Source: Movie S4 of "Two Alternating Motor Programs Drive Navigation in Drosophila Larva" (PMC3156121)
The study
The authors film freely crawling second-instar larvae on agar while the temperature is varied, and measure how individual body segments contract during crawling and turning.

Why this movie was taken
It is one example of a reorientation maneuver, recorded during the cooling phase of a sinusoidal temperature cycle (14-16°C, 2 min period). Genotype w;Mhc-GFP c110/CyO: GFP is fused to muscle myosin heavy chain, and local brightness rises when muscle contracts. Right panel: the larva, kept in view by a moving stage, so its travel is not shown directly. Overlays: body outline, red lines between segments, green dot at the head, red/orange dot at the tail, blue dots on the centerline. Upper left: kymograph of fractional intensity change; 0 is the head, +11 and -11 the tail along the left and right sides. Lower left: log of right/left segment length ratio, head 0 to tail 11; positive means the left side is shorter. Segments run T1-T3, then A1-A8. A red vertical line appears to mark current time. Acquired at 8 Hz; axes span about 10.5 s; the first frame's line is already at the end. No scale bar.

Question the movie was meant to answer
Which segments contract, on which side and when, as a larva makes a turn?

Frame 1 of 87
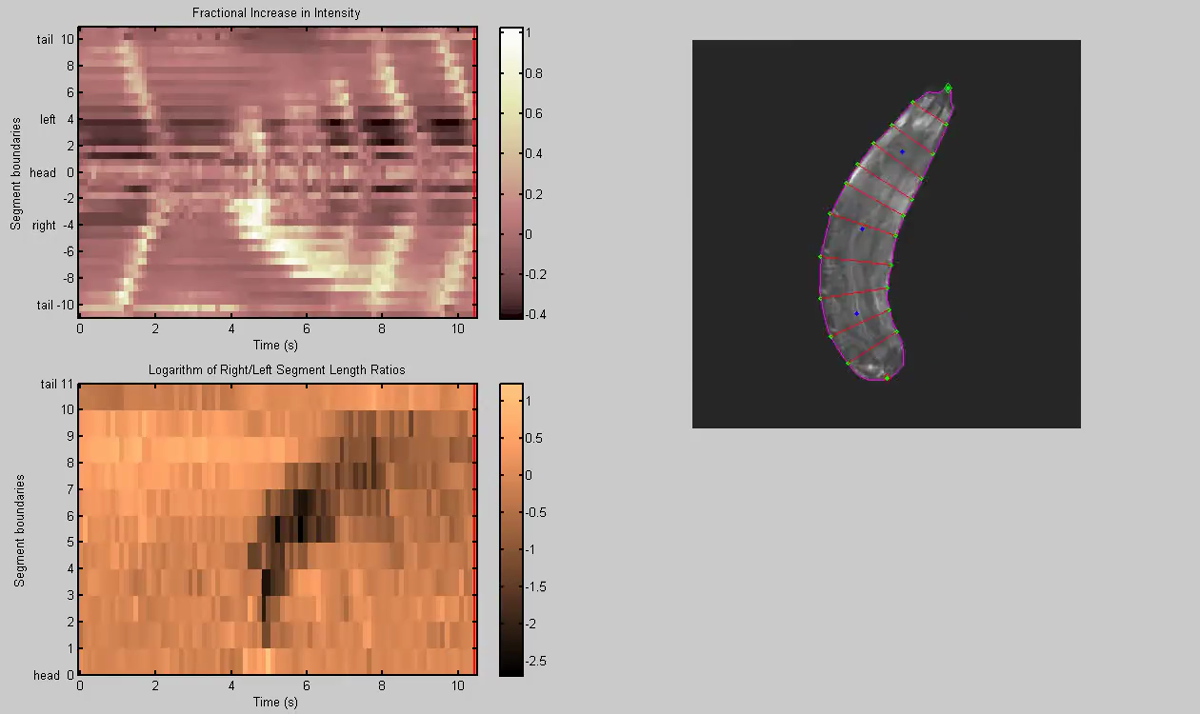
A Drosophila larva crawls by contracting the body-wall muscles of its three thoracic (T1-T3) and eight abdominal (A1-A8) segments against its fluid-filled cavity. As known from other work, segmental motor circuits in the ventral nerve cord drive forward crawling, activating left and right sides together in a wave from tail to head. A turn requires breaking that symmetry. Mhc-GFP labels the muscle myosin, so a segment brightens as its muscle shortens and packs together. The experiment asks which segments break symmetry, on which side and when, during a turn made while the larva is being cooled.

The larva is probably in a forward stride here. Around A1-A2 the muscle is bright on both flanks and the segment boundaries are crowded, while the segments behind are long and dim, as if already relaxed. This matches the last kymograph columns rather than time zero, so the image is probably the end of the sequence. The posterior body is still curved, consistent with the slightly shorter right side in the late length ratios.

The kymographs already show the whole recording: a symmetric wave at 1-2 s, strong right-sided anterior contraction near 4-5 s that shifts tailward over about 3 s, then renewed tail-to-head waves.

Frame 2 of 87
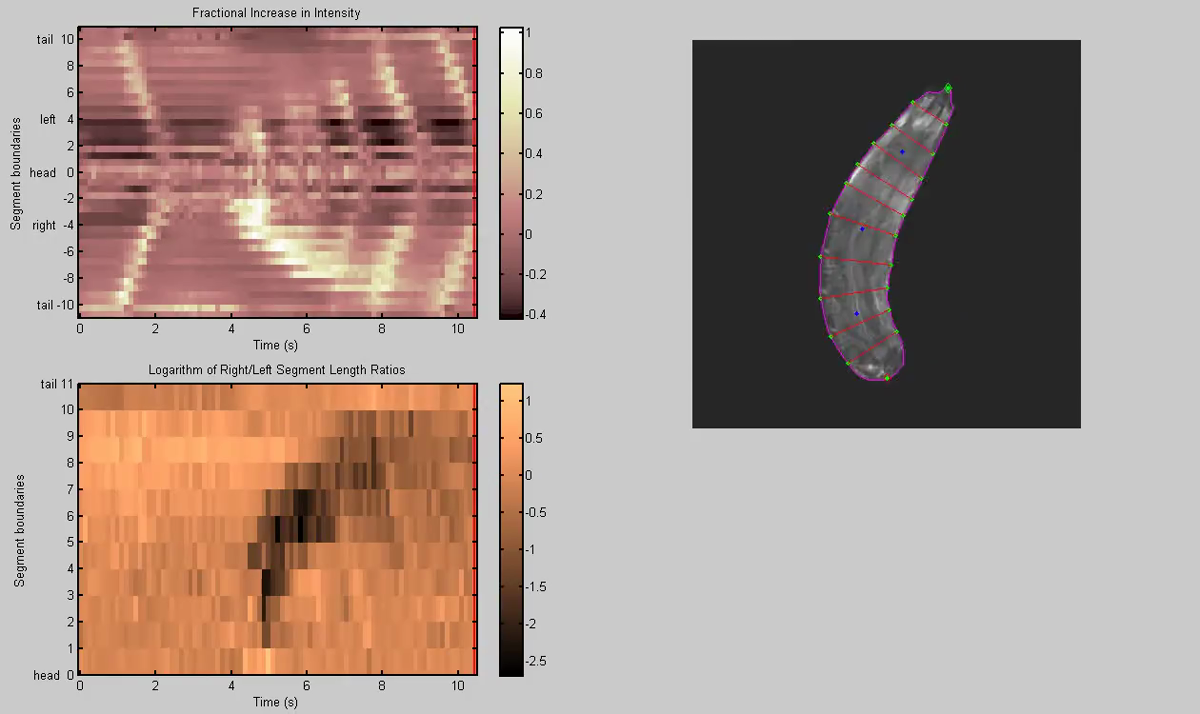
The larva shows no new movement here: the A1-A2 muscle is just as bright, the segment boundaries sit in the same places, and the posterior curve is unchanged.

This is unlikely to be a real pause. In the intensity kymograph, the symmetric wave at 1-2 s crosses about six or seven segments in just under a second, so one 8 Hz step should carry a live contraction forward by nearly a segment. The time line also stays at the end of the record, so this is most likely the same image held or repeated, and it says nothing about whether the muscles are sustaining tension. That fits the earlier reading of this posture as the end of the sequence, with the turn already over and forward waves resumed.

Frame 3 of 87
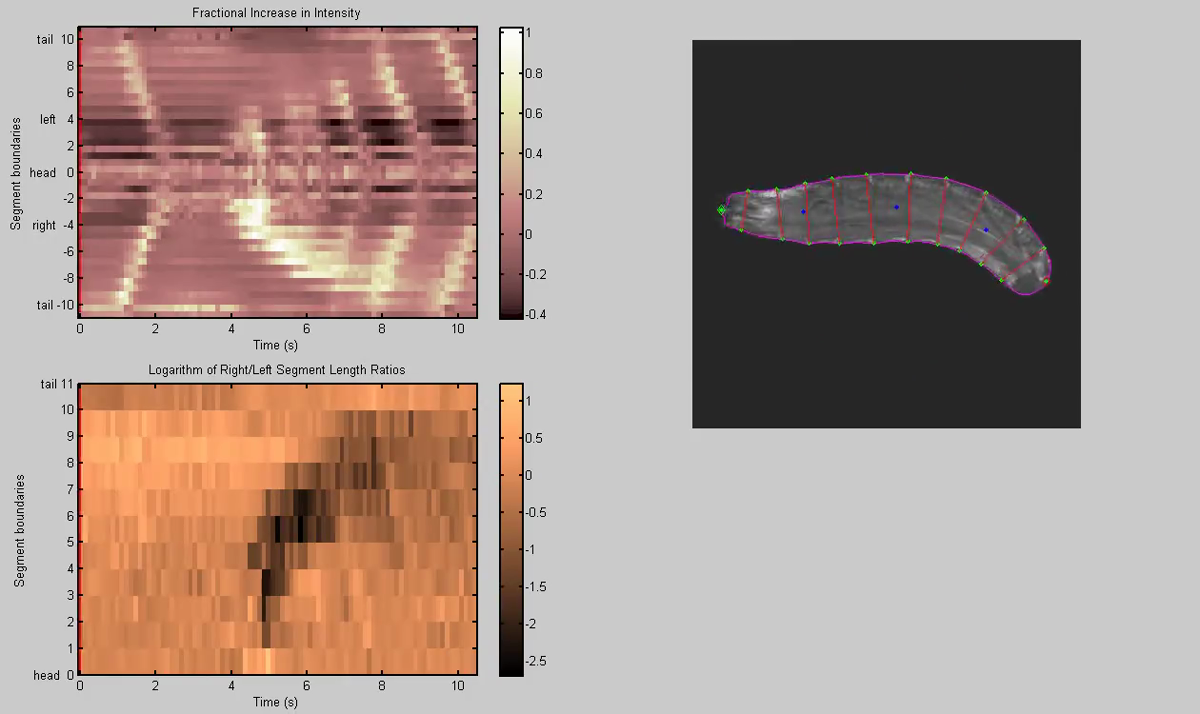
The larva is now at the true start of the record, before the turn and between forward strides. The time line has jumped to 0 s, which confirms that the first two images came from the end. The mid-abdominal segments are long, fairly evenly spaced and dim on both sides, so no contraction wave is crossing them; the kymograph shows the first one starting at the tail about 1 s later. The bright thoracic muscle is probably baseline signal, since the kymograph shows little increase there.

The rear abdomen bends toward the larva's left, its boundaries crowded on that flank, matching the positive length ratios around A5-A6. This is probably left over from an earlier leftward turn, with the rear still following the head's path.

If the camera did not rotate, comparing start with end gives a net heading change of roughly 120° to the right. The posterior curve also reverses from left to right, as expected if the strong right-sided contraction at 4-5 s produced the turn.

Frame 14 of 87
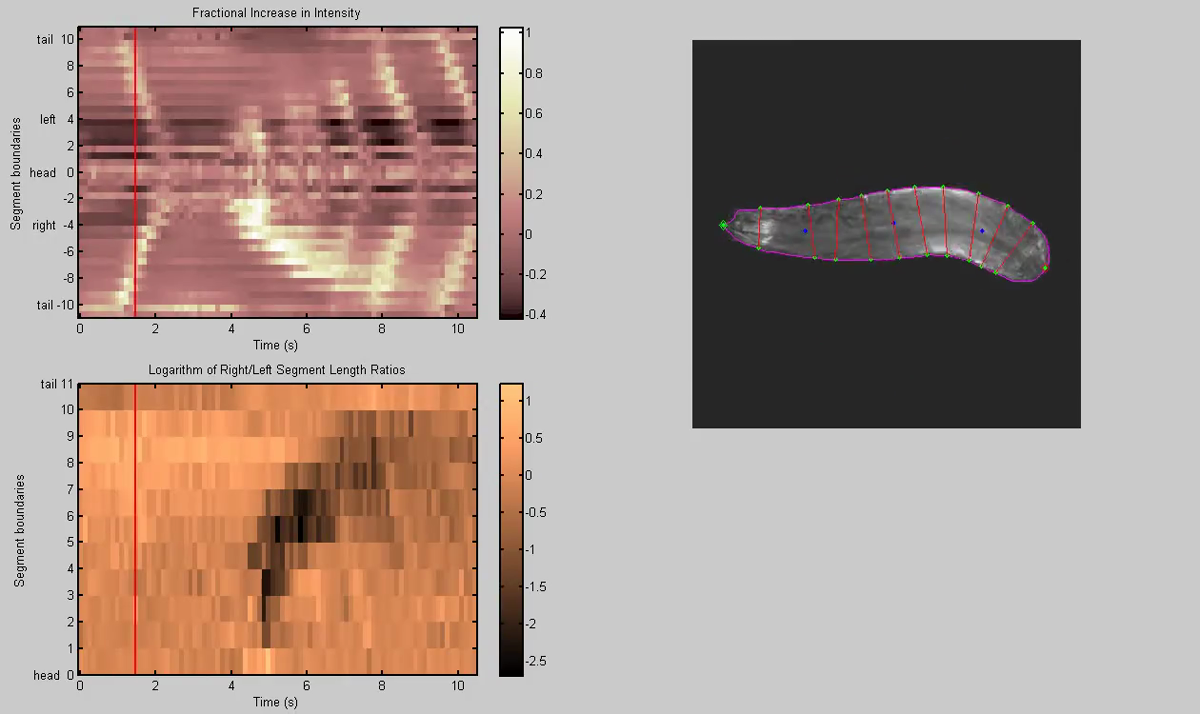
The larva has begun a forward stride. For about the first second its abdomen stayed quiet. Then muscle in the rear abdominal segments brightened, A7 first, and by about 1.5 s the brightest Mhc-GFP lies around A3-A5, where the segments are now shorter. A6-A8 are already dimming, so those muscles are probably relaxing behind the wave. The tail has been drawn forward and the rear bend is shallower, as expected if posterior muscle shortens and hauls the rear along. The head end shows little change; its advance would come later in the stride.

Both flanks brighten at the same level and the same moment, so the motor circuits are probably still driving left and right together. The right flank brightens more, up to about twice as much in some segments, without the body bending right. A slight roll that exposes more right-sided muscle could explain that, so flank brightness alone is a poor measure of one-sided drive in this animal.

The rear remains curved to the left, with positive length ratios around A5-A6. A bend can therefore persist without stronger contraction on its inner side, which supports reading it as left over from an earlier turn. The coming turn has not yet begun.

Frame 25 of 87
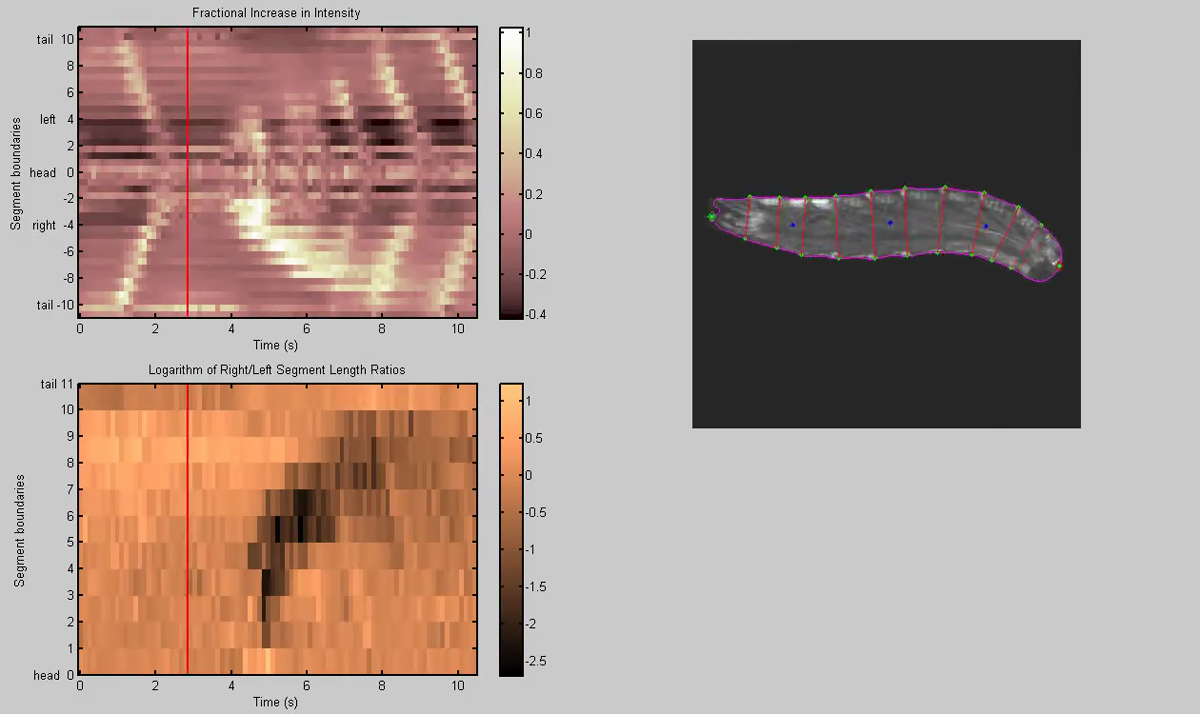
The larva completes its forward stride and lengthens again before any turn begins. The contraction passes from A3-A5 to A1-A2 by about 1.9 s and reaches T2-T3 by about 2.2 s, and each abdominal segment lengthens and dims behind it. The body is now some 7-8% longer than at mid-wave. Relaxing muscle and internal fluid pressure probably re-extend the segments, while the rear's grip on the agar lets the head end move forward.

T2 and T3 remain shorter than the mid-abdominal segments, and a bright patch persists on the right flank of the anterior body. The kymograph shows right T3-A1 staying above its pre-stride level while the left falls back almost to it. This could be residual or early right-sided muscle tone, but a slight roll of the body would also bring flank muscle into view. Anterior length ratios stay near zero, so this muscle is not visibly bending the body. The rear still curves left, most sharply at A6, but the trunk ahead of it has nearly lined up with the head, so one stride has straightened the body only in part.

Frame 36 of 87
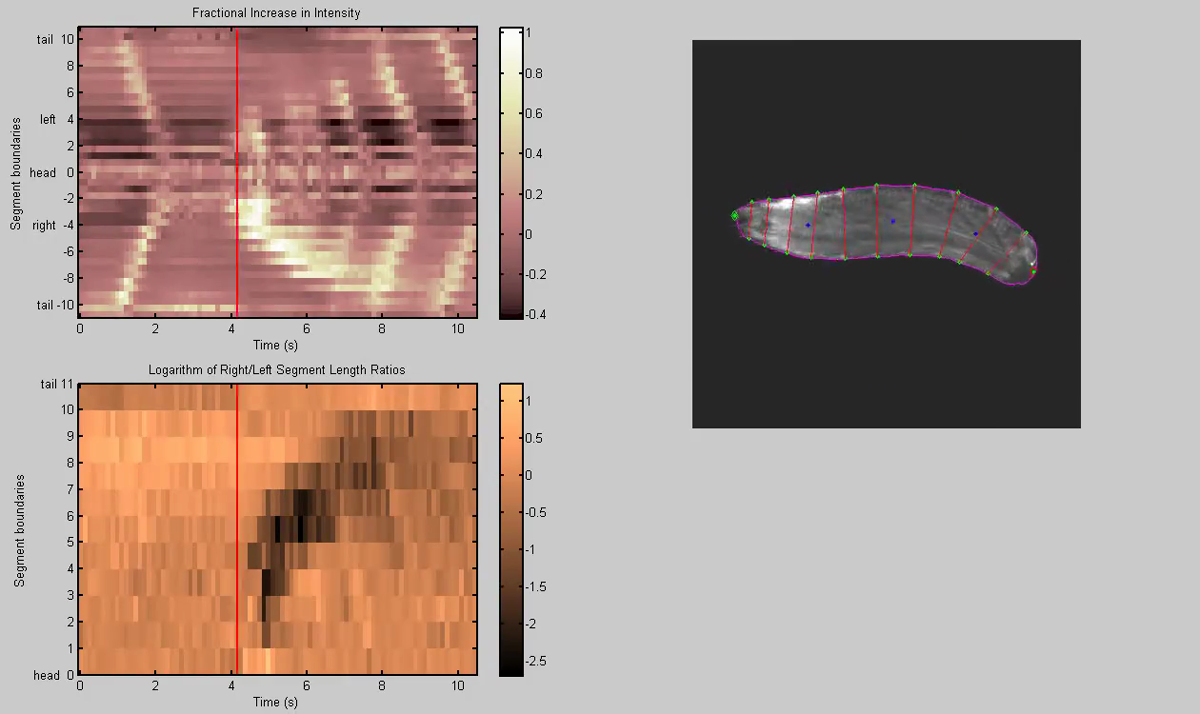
The larva has stopped striding and is contracting its front end, which is probably the opening step of the turn. For more than a second after the last stride it stayed extended, with no new wave from the tail. Then, from about 3.8-3.9 s, the thorax shortened and Mhc-GFP brightened, first in T3 and then in A1. By 4.1 s, T1 and T2 had lost roughly 40% of their length and A1 about a fifth, on both sides. The body lost over a tenth of its length while A3-A8 stayed long and dim, so this is a local anterior contraction, not the end of a forward wave.

The right flank is brighter, but it was brighter before, and so far the thoracic signal has climbed almost equally on the two sides. The length ratios stay near zero, except for a slight right-sided shortening that may be starting at A2. The front is therefore being pulled in symmetrically, or nearly so, before it bends. The earlier bright right-flank patch did not build steadily, which weakens the idea that it was early turning tone. The rear's left curve persists.

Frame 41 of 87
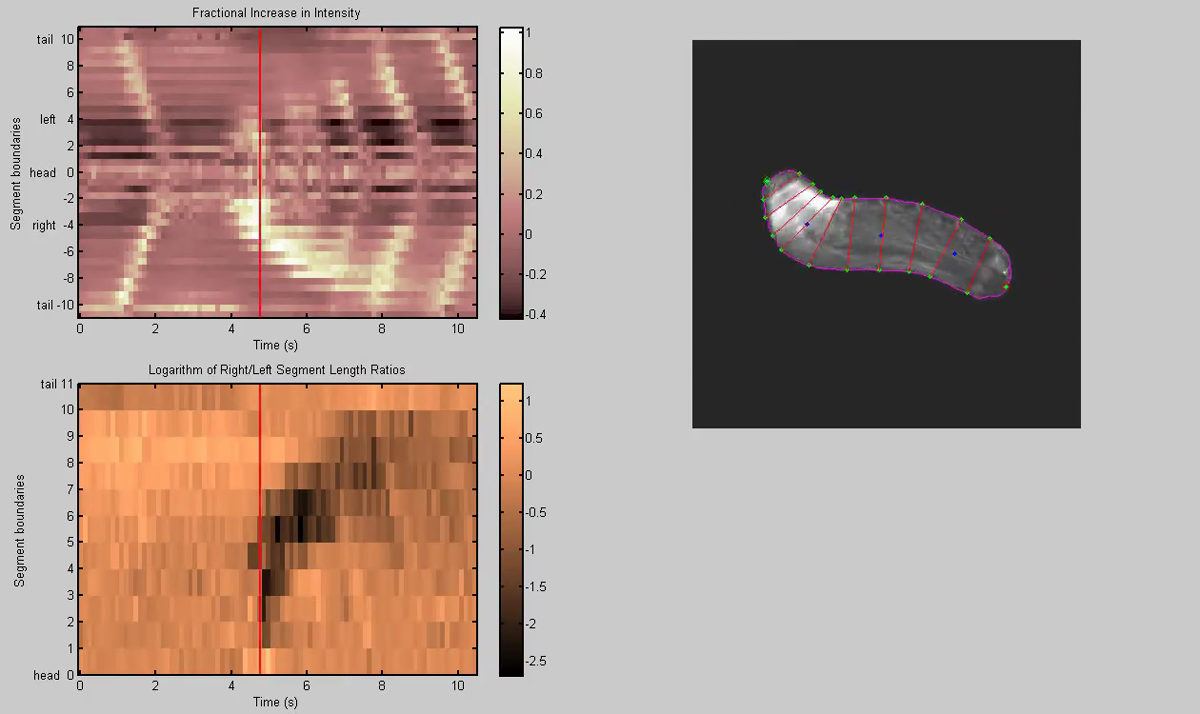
The larva now makes the turn itself: it bends its front end to the right by shortening right-side muscle more than left. Until about 4.4 s T1-A1 still shorten on both sides, and Mhc-GFP brightens across their full width, including the left flank. Symmetry then breaks clearly first at A2, whose right side shortens to about a quarter of its left by about 4.5 s. A3 follows, with T2-A1, by about 4.8 s. The front swings right by about 45° in under half a second, while boundaries from the thorax to A2 crowd on the right and fan out on the left.

Most of the bend lies at A2-A3, the probable hinge, with the stiffened front carried around it. In A1-A2 the right-side signal began to rise about twice as much as the left from about 4.25 s, just before the strong bend. That fits biased muscle drive, but the stride at 1-2 s had a similar right-side excess without any right bend, so brightness alone does not show it; the fanned boundaries are the firm evidence of asymmetry. Early left-side contraction may retract and stiffen the front. A4-A8 stay long and dim, and the rear keeps its left curve, so the turn is still confined to the front.

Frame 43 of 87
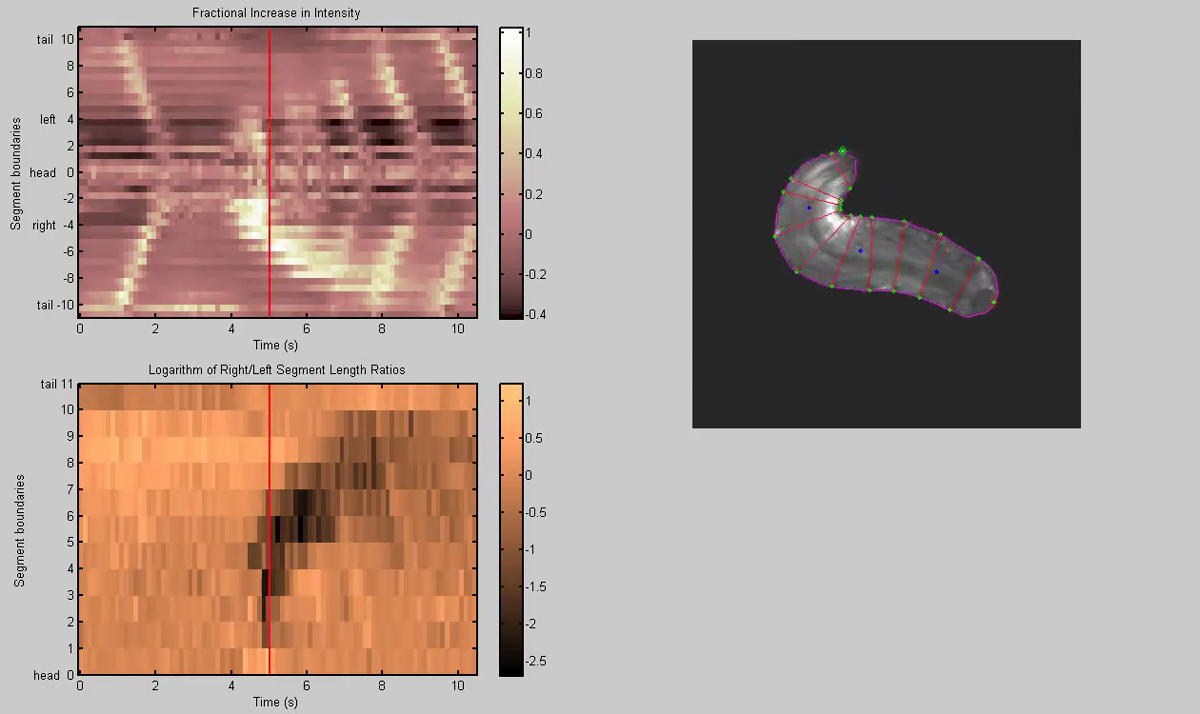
The larva deepens the right turn, now by releasing its left side while the right stays short. The front swings another 60° or so in a quarter second, mostly in the first half, until the head points at about a right angle to the trunk. Mhc-GFP was at first still bright across the front; it then fades on the left and in T1-T2, staying strong only along the inner right flank, from about T3 to A3. T2 also lengthens, especially on the left.

The left muscles are probably relaxing and being stretched by internal pressure, so the head reaches out in its new direction. Stretching alone would dilute the signal, so part of the dimming may be passive.

Right-sided shortening is also moving tailward: the A3 length ratio turns strongly negative, with a weaker change in A4, while A5-A8 stay dim. The bend, first hinged at A2-A3, now spans several segments and has begun to travel.

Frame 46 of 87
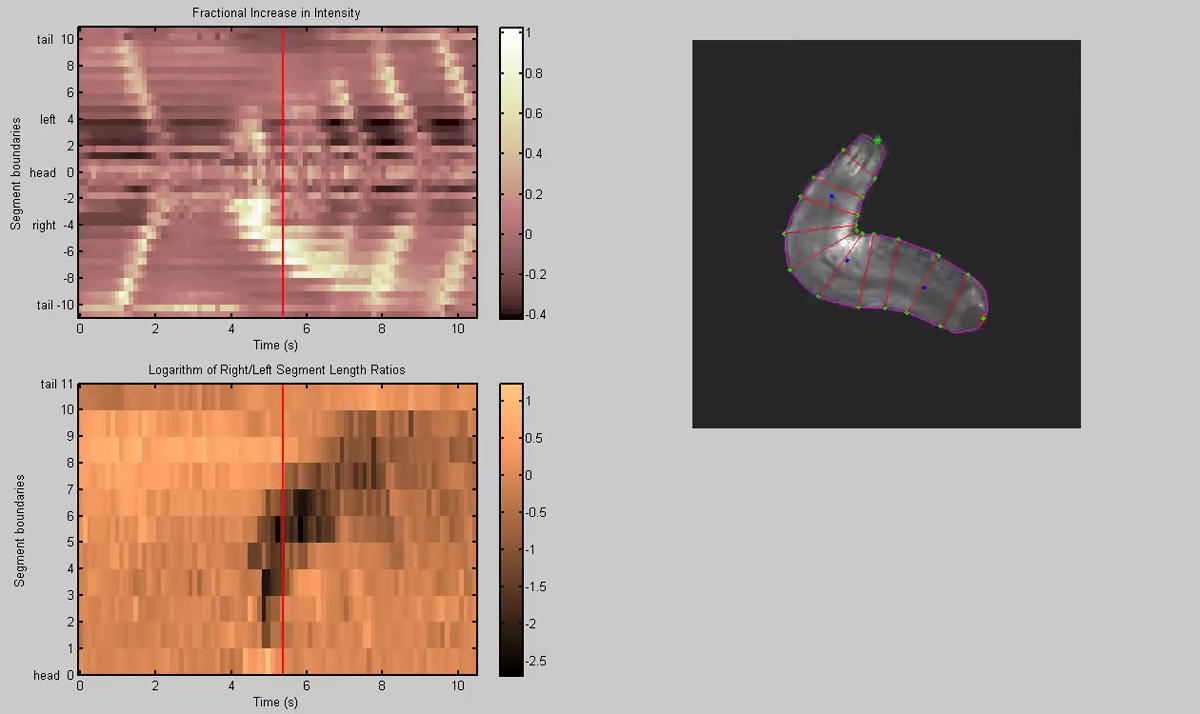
The larva has stopped swinging its head and now extends its front along the new heading, while the bend moves tailward. The head stays at roughly a right angle to the rear trunk, but T1-T3 lengthen and straighten. Their right side releases, so T3's boundaries become nearly parallel and the thoracic length ratios return toward zero. With the thorax dim, internal pressure probably re-extends it as its muscle relaxes.

Right-sided contraction persists farther back. Mhc-GFP is now concentrated on the inner flank around A2-A4; A3 remains extremely short on the right, and A4 joins it, with a strongly negative ratio. A5-A8 remain dim, and the rear still curves slightly left. Because front segments release as A4 shortens, this looks like a travelling one-sided contraction, opposite in direction to the forward-crawling wave. Motor drive probably passes tailward, but following segments may also be shortened passively as they enter the bend. At A3-A4 the signal rises together with the shortening, and packed muscle brightens whatever shortens it, so the movie does not separate the two.

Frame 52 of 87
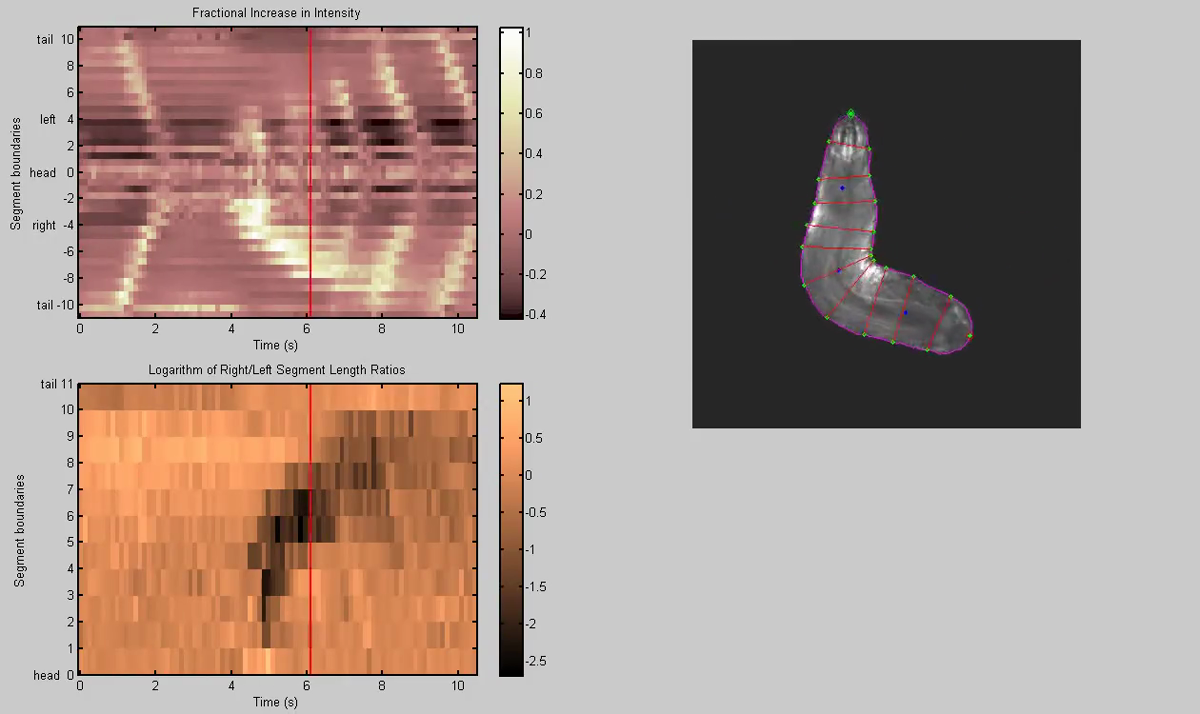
The larva straightens its front along the new heading while the one-sided contraction moves on toward the tail. Mostly in the first third of a second, the head swings back left by about 20-25°, partly opening the bend. On the right, A1 and A2 lengthen again. On the left, they shorten by more than a third and Mhc-GFP brightens along that flank, so these boundaries become nearly parallel. Right-side release with elastic recoil of the stretched left wall could explain this, but the brightening suggests some left-side contraction as well; denser packing as the wall recoils could also add signal.

A3 stays tightly folded on the right, A4 folds further, and A5 begins to shorten there. The brightest muscle now lies around A4-A5, at the tailward edge of the sharpest fold. At A5 brightening and right-side shortening begin together, at about 5.4-5.5 s, with neither clearly leading. That is compatible with active tailward drive, but also with muscle being packed as the fold arrives. A6-A8 remain dim, so no new forward stride has begun.

